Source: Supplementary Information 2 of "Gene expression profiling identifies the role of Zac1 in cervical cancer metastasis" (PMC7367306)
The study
The authors study Zac1 (gene PLAGL1), a zinc-finger transcription factor, in human cervical cancer, using patient gene expression data, tissue staining and cultured cervical cancer cell lines made to overexpress mouse Zac1 (mZac1).

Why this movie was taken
It is a wound healing (gap) assay on SiHa cervical cancer cells. Cells were seeded on both sides of a culture insert with a nominal 500 µm gap. Left panel: cells transfected with the empty HA vector (control). Right panel: cells transfected with HA-tagged mZac1. Cells were kept in 0.1% serum for 24 h before the assay to limit proliferation. Transmitted-light images, 10x objective, no fluorescent marker. The methods state hourly images for 24 h, but the clocks printed in each panel run for about 48 h; the two panels were recorded on different dates. A small yellow scale bar, apparently labelled 10 µm, is at the lower right of each panel.

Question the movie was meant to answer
How do the cells at the two edges and the width of the gap behave over time in each panel, and do the panels differ?

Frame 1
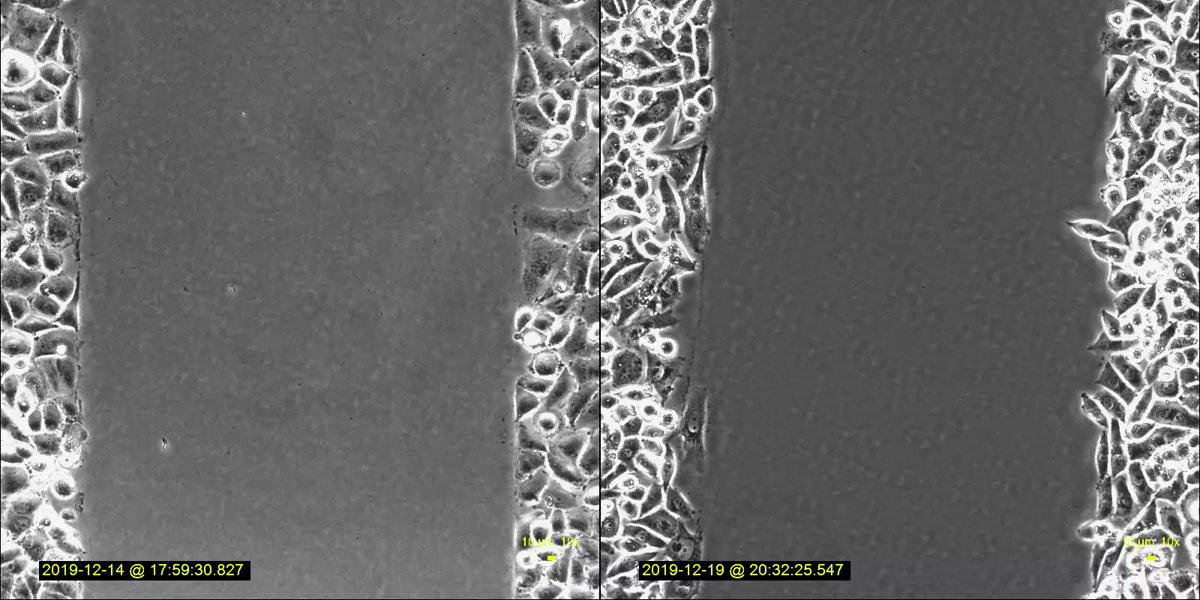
Two sheets of SiHa cells, an epithelial line from a cervical squamous carcinoma, face each other across bare substrate. When the insert is lifted, the border cells are not crushed as in a scratch; they simply lose contact with neighbours on one side. In epithelial cells generally, such a free edge favours Rac- and actin-driven lamellipodia toward the open space, new integrin adhesions and traction, while cadherin junctions pull the followers along. The 24 h in low serum should limit division, so closure should report mostly migration, though over 48 h proliferation and cell loss could still contribute. The test is whether mZac1, a transcription factor acting through its target genes, changes that behaviour.

Both gaps are still open and empty of cells. The control cells form a flat cobblestone sheet with a nearly straight border moulded by the insert, and few obvious protrusions. The mZac1 cells are more crowded, with many spindle-shaped or rounded, and a few pointed cells already reach past the right-hand border. This may reflect mZac1, but density, transfection stress or time since insert removal could also explain it. The mZac1 gap also starts about a tenth narrower, so each panel is best judged against its own start.

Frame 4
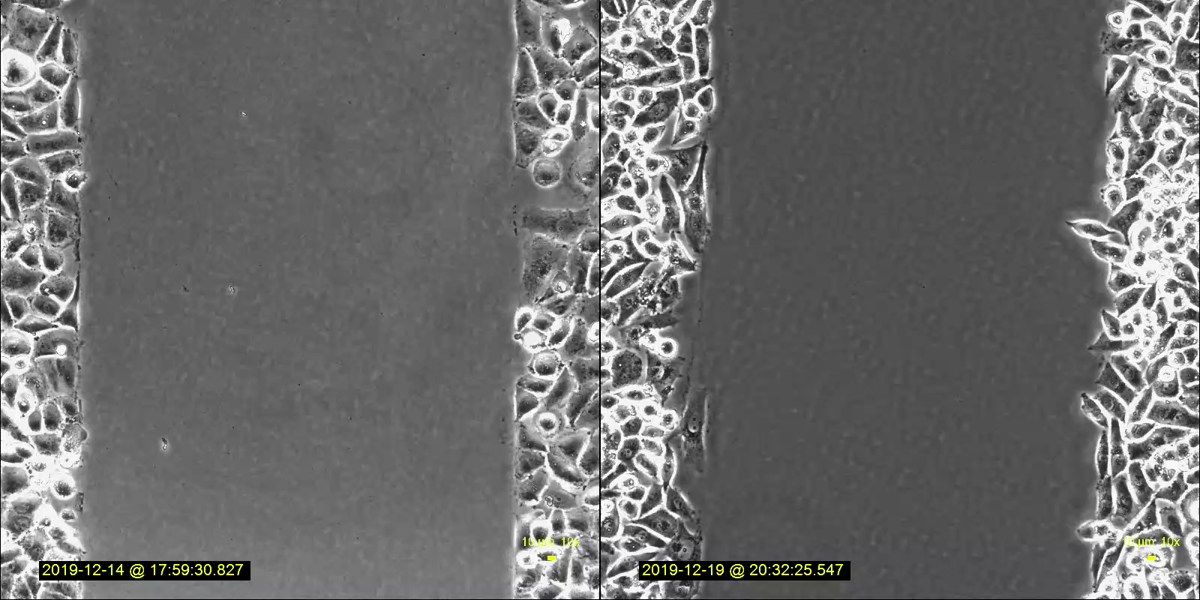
Neither cell sheet has moved, because no experimental time has passed: both printed clocks still show their starting times, so the movie is holding its first time point. The control border cells keep the straight edge left by the insert, and the pointed mZac1 cells on the right-hand border, including the spindle-shaped one reaching furthest into the gap, keep the same outline and reach. This stillness therefore says nothing about how quickly SiHa cells respond to a free edge, and it should not be read as a lag before migration or as an inhibitory effect of mZac1. These positions simply serve as the baseline for each gap. Whether the protruding mZac1 cells are actively leading or were just left in that shape when the insert came off can only be judged once the clocks advance.

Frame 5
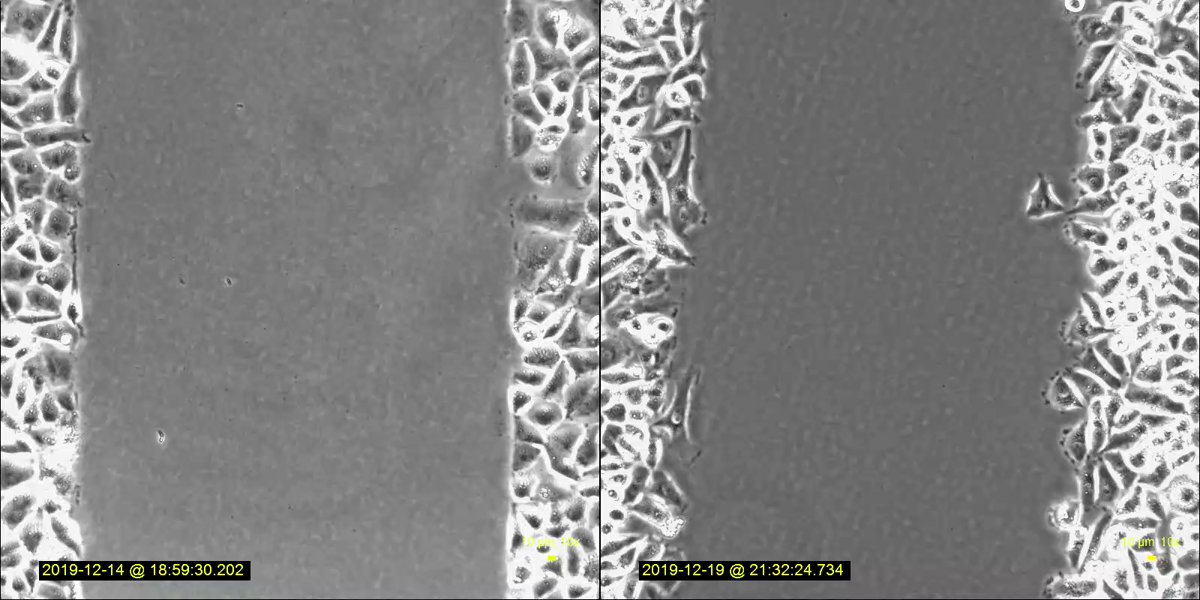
The mZac1 cells on both borders have begun to spread and crawl within the first hour, most visibly on the right-hand side, while the control borders remain almost straight. Several pointed or edge-parallel mZac1 cells now have broad, rounded fronts rimmed with dark spots. These are probably lamellipodia, with Rac-driven actin pushing the membrane out over new adhesions, though the spots could be ruffles or small retraction remnants. The spindle-shaped cell that reached furthest has become triangular and moved further out, trailing a thin tail toward the sheet, so it was an active migrator and not just left in that shape.

The mZac1 gap has narrowed by roughly 5%. The whole field also drifts toward the left in this hour, which exaggerates the right-hand advance and hides the left-hand one; with that drift removed, both mZac1 borders moved out, the right somewhat more than the left. Control width changes less. An hour is too short for division to explain this, so spreading and migration dominate. The early difference fits an mZac1 effect, but crowding or preparation could also produce it.

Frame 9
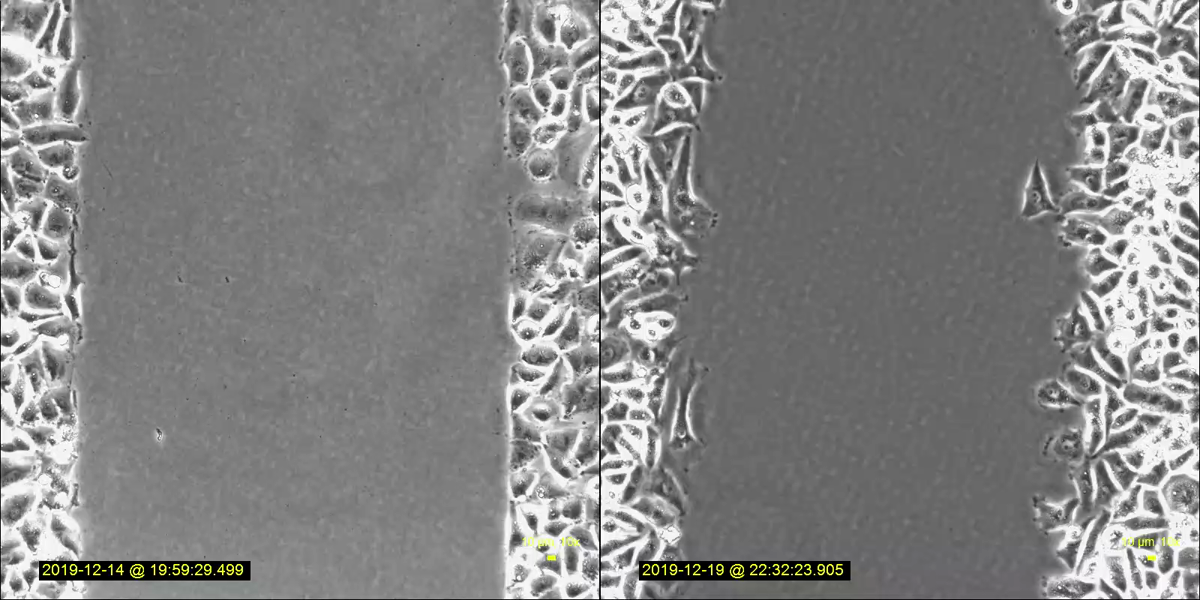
The mZac1 sheet is now moving from both sides, and its border is loosening into individual crawling cells. Along the left-hand border, several cells have pushed fresh tips into the gap while cells behind them stayed in place, so this advance is real and not field drift. On the right-hand border, a bright, rounded cell has flattened into a broad, spread shape. Two edge cells that lay along the border have edged outward, one of them becoming teardrop-shaped with its narrow end toward the sheet. That front-rear polarity suggests protrusion ahead and contraction behind, with neighbour contacts probably weakening.

Progress is uneven: the triangular leader has drawn in its tail and lengthened along the border, gaining little ground, as cells lacking stable polarity often do.

The mZac1 gap narrows by about another 4%, so it has lost 8-9% of its starting width in two hours, with both borders contributing. The control borders stay straight and their gap is essentially unchanged over this hour. Two hours in, the panels differ in both edge behaviour and closure, but differing density or preparation could still explain it.

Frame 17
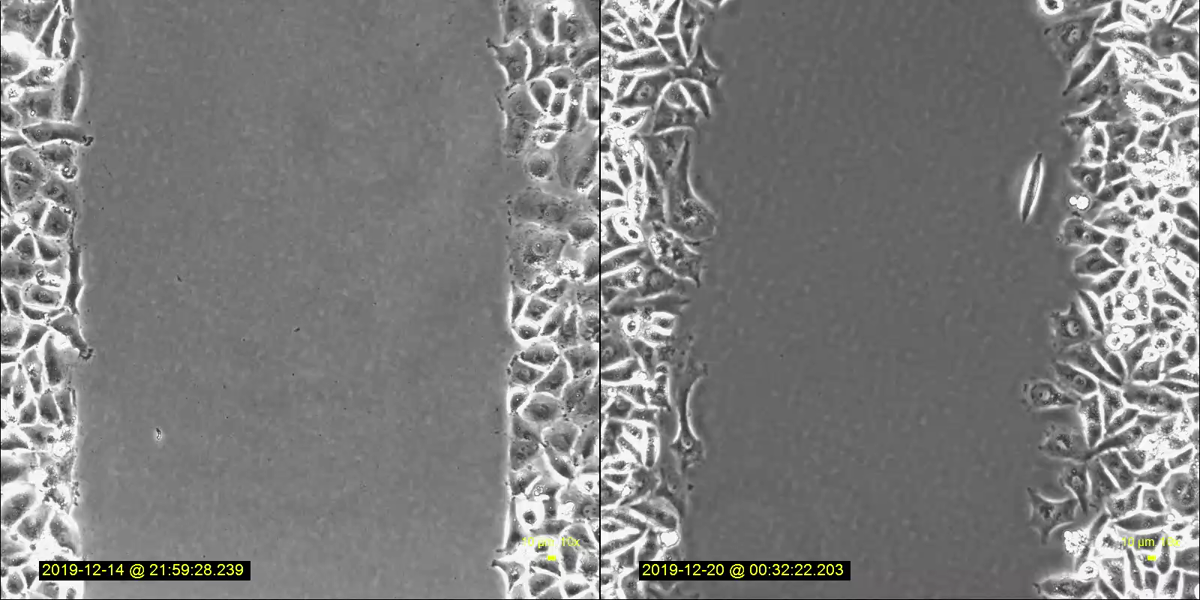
The control sheet has now started to respond: a few border cells, on both sides, have broken the straight insert-moulded edge with short protrusions tipped by dark, ruffle-like spots. These probably mark new actin-driven lamellipodia. Most of their neighbours stay in line, so the control gap is scarcely narrower. The earlier contrast is therefore partly one of timing, not an inability of control cells to protrude.

In the mZac1 sheet, the teardrop-shaped cell on the right-hand border keeps its spread front and creeps outward while cells deeper in the sheet hold position, confirming real migration. By contrast, the former triangular leader has collapsed into a slim, bright spindle lying parallel to the border and separated from the sheet. It has probably lost its broad lamellipodium and adhesion area, and it gains little ground.

More mZac1 cells look round and bright, including a doublet at the border. These could be dividing, detaching or dying, and unlabelled images cannot yet distinguish these.

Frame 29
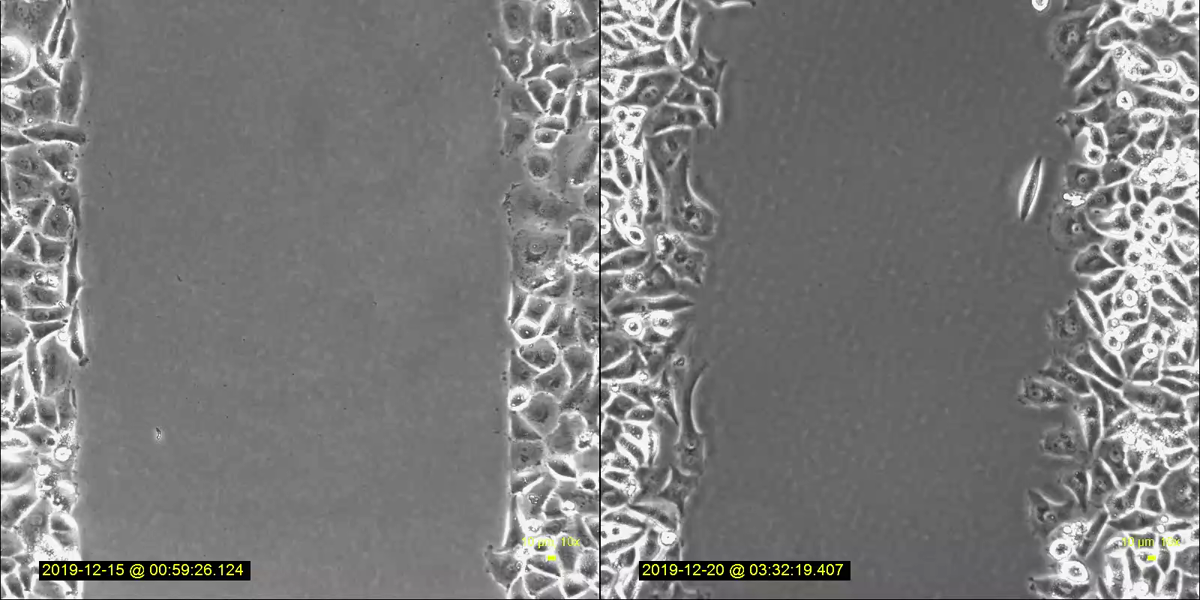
Both sheets are still testing the free edge with protrusions, and over these three hours little of that becomes forward movement. In the control, the ruffled tips on the left-hand border have partly drawn back, leaving those cells nearly in line with the edge. A border cell at the lower right keeps its ruffled front. The control gap is essentially unchanged, so these protrusions are probably failing to form lasting adhesions, or neighbour junctions are holding the cells back.

The mZac1 teardrop cell creeps only slightly outward, while the star-shaped cell below it draws in a lower arm and gains almost nothing. Left-border advance is patchy, clearest in the upper cells. The detached spindle stays put, so being free of neighbours is not enough for efficient migration.

The bright border doublet has shrunk to small remnants rather than spreading as two daughters, which favours death or detachment over division there. The mZac1 edge remains looser, but its closure is slow.

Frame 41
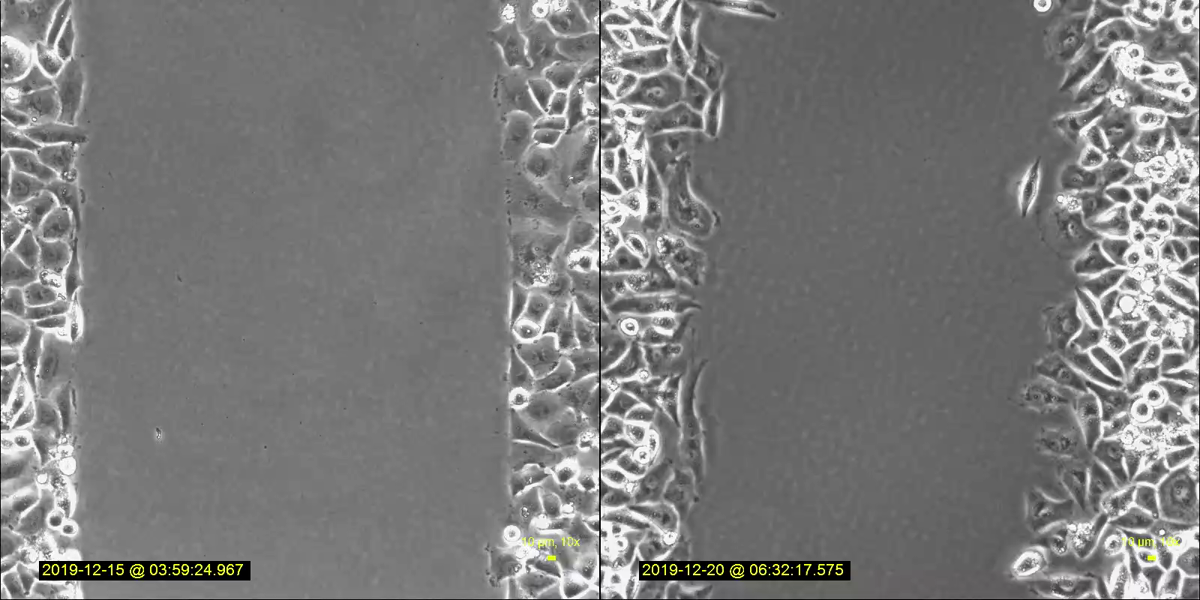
The mZac1 sheet is still able to divide, so low serum has limited proliferation but not abolished it. Behind the right-hand border, an attached cell rounds into a single large sphere within an hour, then becomes two touching round cells. This sequence indicates mitotic rounding and cytokinesis, unlike the earlier border doublet that shrank to remnants. The daughters have not yet respread, and one division adds almost nothing to closure.

The border itself has nearly stalled. The spread mZac1 cells on the right keep reshaping their ruffled fronts but gain very little ground, and the detached spindle stays put. Advance is local: at the top of the gap a long, slender cell is crawling in from beyond the field, its tip reaching further each hour while its rear stays out of view, and a bright, rounded cell at the lower right now sits further out.

Control cells also ruffle without moving their gap edges. Both sheets probably lack stable traction or polarity, perhaps because serum is scarce, so the early mZac1 lead is not accelerating.

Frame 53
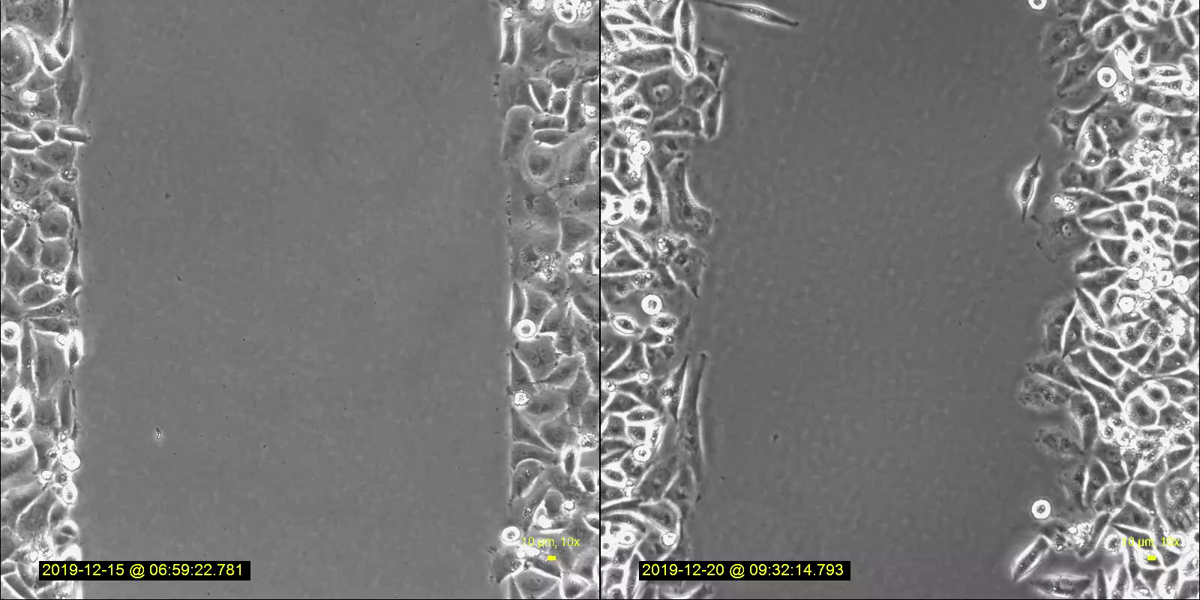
Control SiHa cells are dividing too, so proliferation persists in both sheets despite low serum. On the left-hand control border, a flat cell lying perpendicular to the edge rounds into a bright pair within about an hour, and by the end the two daughters have flattened side by side. They fill the mother's place and push the edge out only marginally. The mZac1 daughters noted earlier are also losing their bright, rounded look and respreading, which supports that division.

At the lower right-hand mZac1 border, a spread front cell has withdrawn its ruffles and become a sphere. Mitotic rounding is plausible, but without two daughters, detachment or death remains possible. Either way, that cell has lost its forward protrusion for now.

Only the slender mZac1 cell entering at the top of the gap clearly reaches further. Its spindle-shaped body is now in view, and its tip has crossed about a further 6% of the starting gap in three hours, so single cells can crawl here even while the sheet does not. The other mZac1 fronts extend and retract with almost no net gain, and the detached spindle stays put. Thirteen hours in, the control gap is essentially unchanged and mZac1 closure remains local.

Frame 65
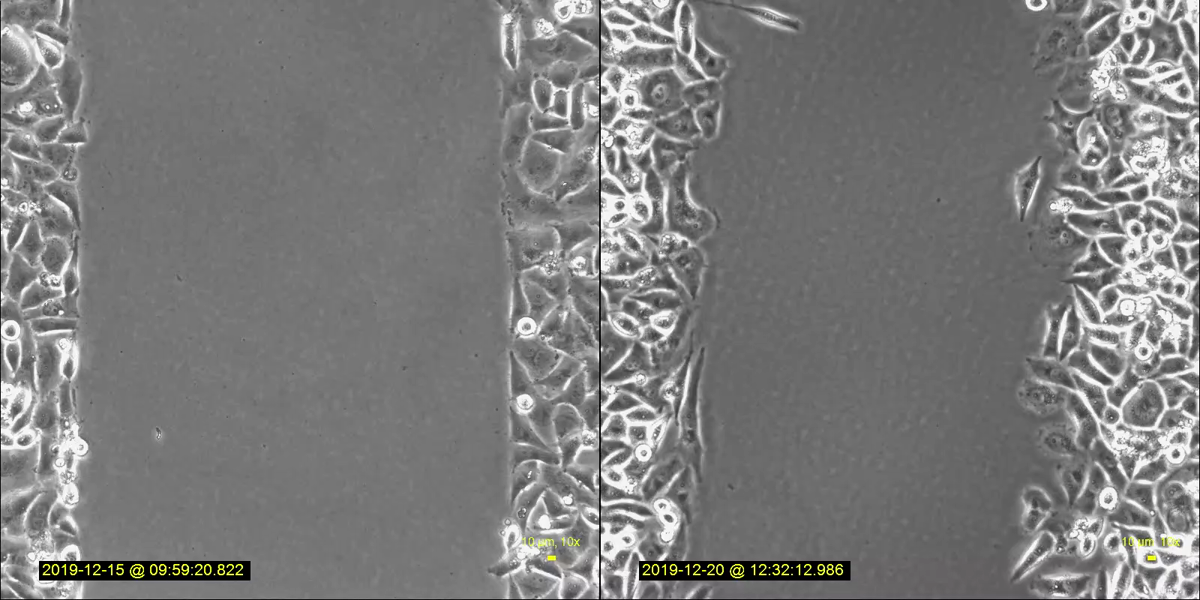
Division and cell death both continue in the mZac1 sheet without much advance. The sphere at the lower right-hand border becomes a bright, irregular double body within an hour, then flattens into a two-lobed, spread shape, so mitotic rounding now looks more likely than detachment. The new daughters, or still-joined pair, re-adhere about where the mother stood. Behind the left-hand border, a round cell becomes a pair and flattens, and a lower cell rounds and then appears as a doublet. Low serum is clearly not silencing the cycle in all cells, but this movie cannot say whether mZac1 alters the division rate.

Other rounded cells do not divide. Behind the upper right-hand border, a sphere that had already stayed round for at least two hours gives way within an hour to a large, granular, blebbed cluster, probably apoptosis.

On the left-hand border, one cell swings its pointed end into a broad, rounded front, probably a fresh lamellipodium. The slender cell at the top of the gap has nearly stalled, and the detached spindle broadens without travelling. Control edges ruffle but hold their line. Sixteen hours in, the mZac1 gap is about 85% of its starting width, though hardly any of that was gained in these three hours, and the control gap is essentially unchanged.

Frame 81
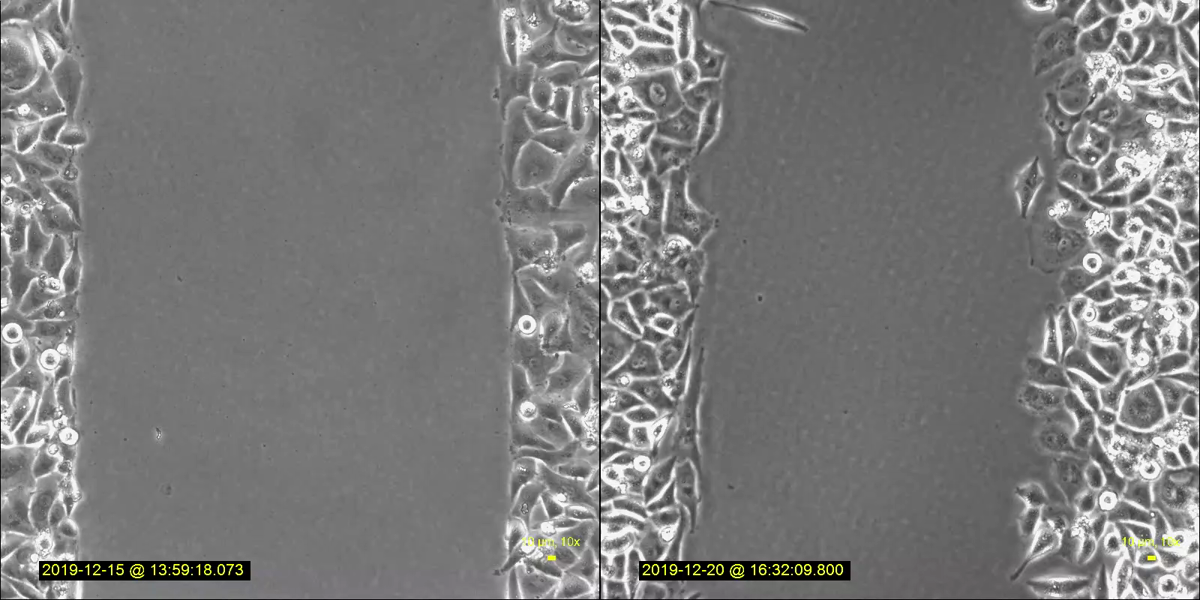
Division is packing the mZac1 sheet more than it is extending it. On the right-hand border, a cell rounds up within an hour, stays spherical for another hour, then becomes two touching bodies that begin to dim and flatten by the end. Another rounds up beside a star-shaped cell above the detached spindle and loses its sphere within about two hours. A third, beside the teardrop cell, is still round after two hours, so its fate is open. In the control, two spheres on the right have persisted throughout these four hours, which fits dying, arrested or detached cells better than ordinary mitosis.

The teardrop cell broadens its thin lamella along the border, yet its front gains almost nothing. Its actin can evidently still push membrane outward, but probably without enough polarity or traction to pull the body along. The broad left-hand front noted earlier has narrowed to a ruffled tip, and the detached spindle stays put. Twenty hours in, the mZac1 gap has lost only another 1-2% of its starting width over this interval, all at the right-hand border, and the control gap has not changed.

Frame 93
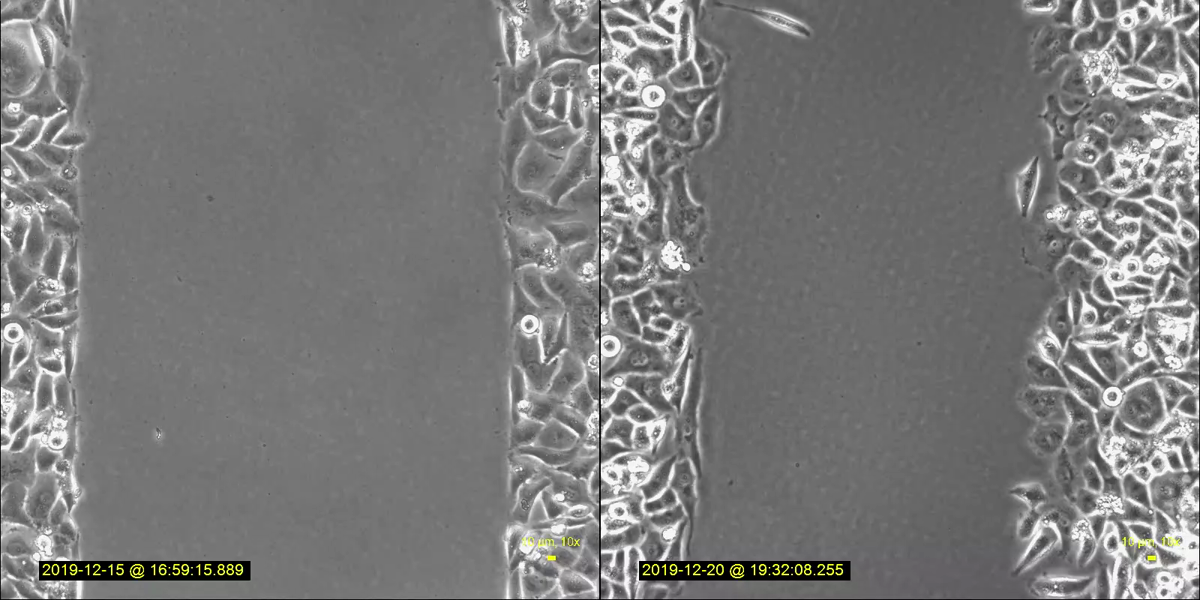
Cell death again accompanies division in the mZac1 sheet. On the left-hand border, a cell with bright granules rounds up, then within the last hour becomes a cluster of bright blebs. This suggests actomyosin-driven blebbing during apoptosis, though unlabelled images cannot prove it. Behind the lower right-hand border, a sphere that had stayed round for about six hours also turns granular in the last hour, so prolonged rounding ended in probable death there. By contrast, the sphere beside the teardrop cell becomes two bodies in the first hour, as in mitosis. Near the dying left-hand cell, a flat cell with a clear nucleus becomes a smooth sphere and stays round for at least an hour, so it is probably entering mitosis.

The ruffled tip next to the dying cell has drawn back into a broader front, and the teardrop cell's thin lamella now looks reduced. The detached cell has slimmed to a spindle again without travelling.

In the control, the lower of the two persistent right-hand spheres has shrunk to a compact, granular body, which favours death over respreading; the other remains round. Control borders hold. Twenty-three hours in, neither gap has measurably narrowed over this interval.

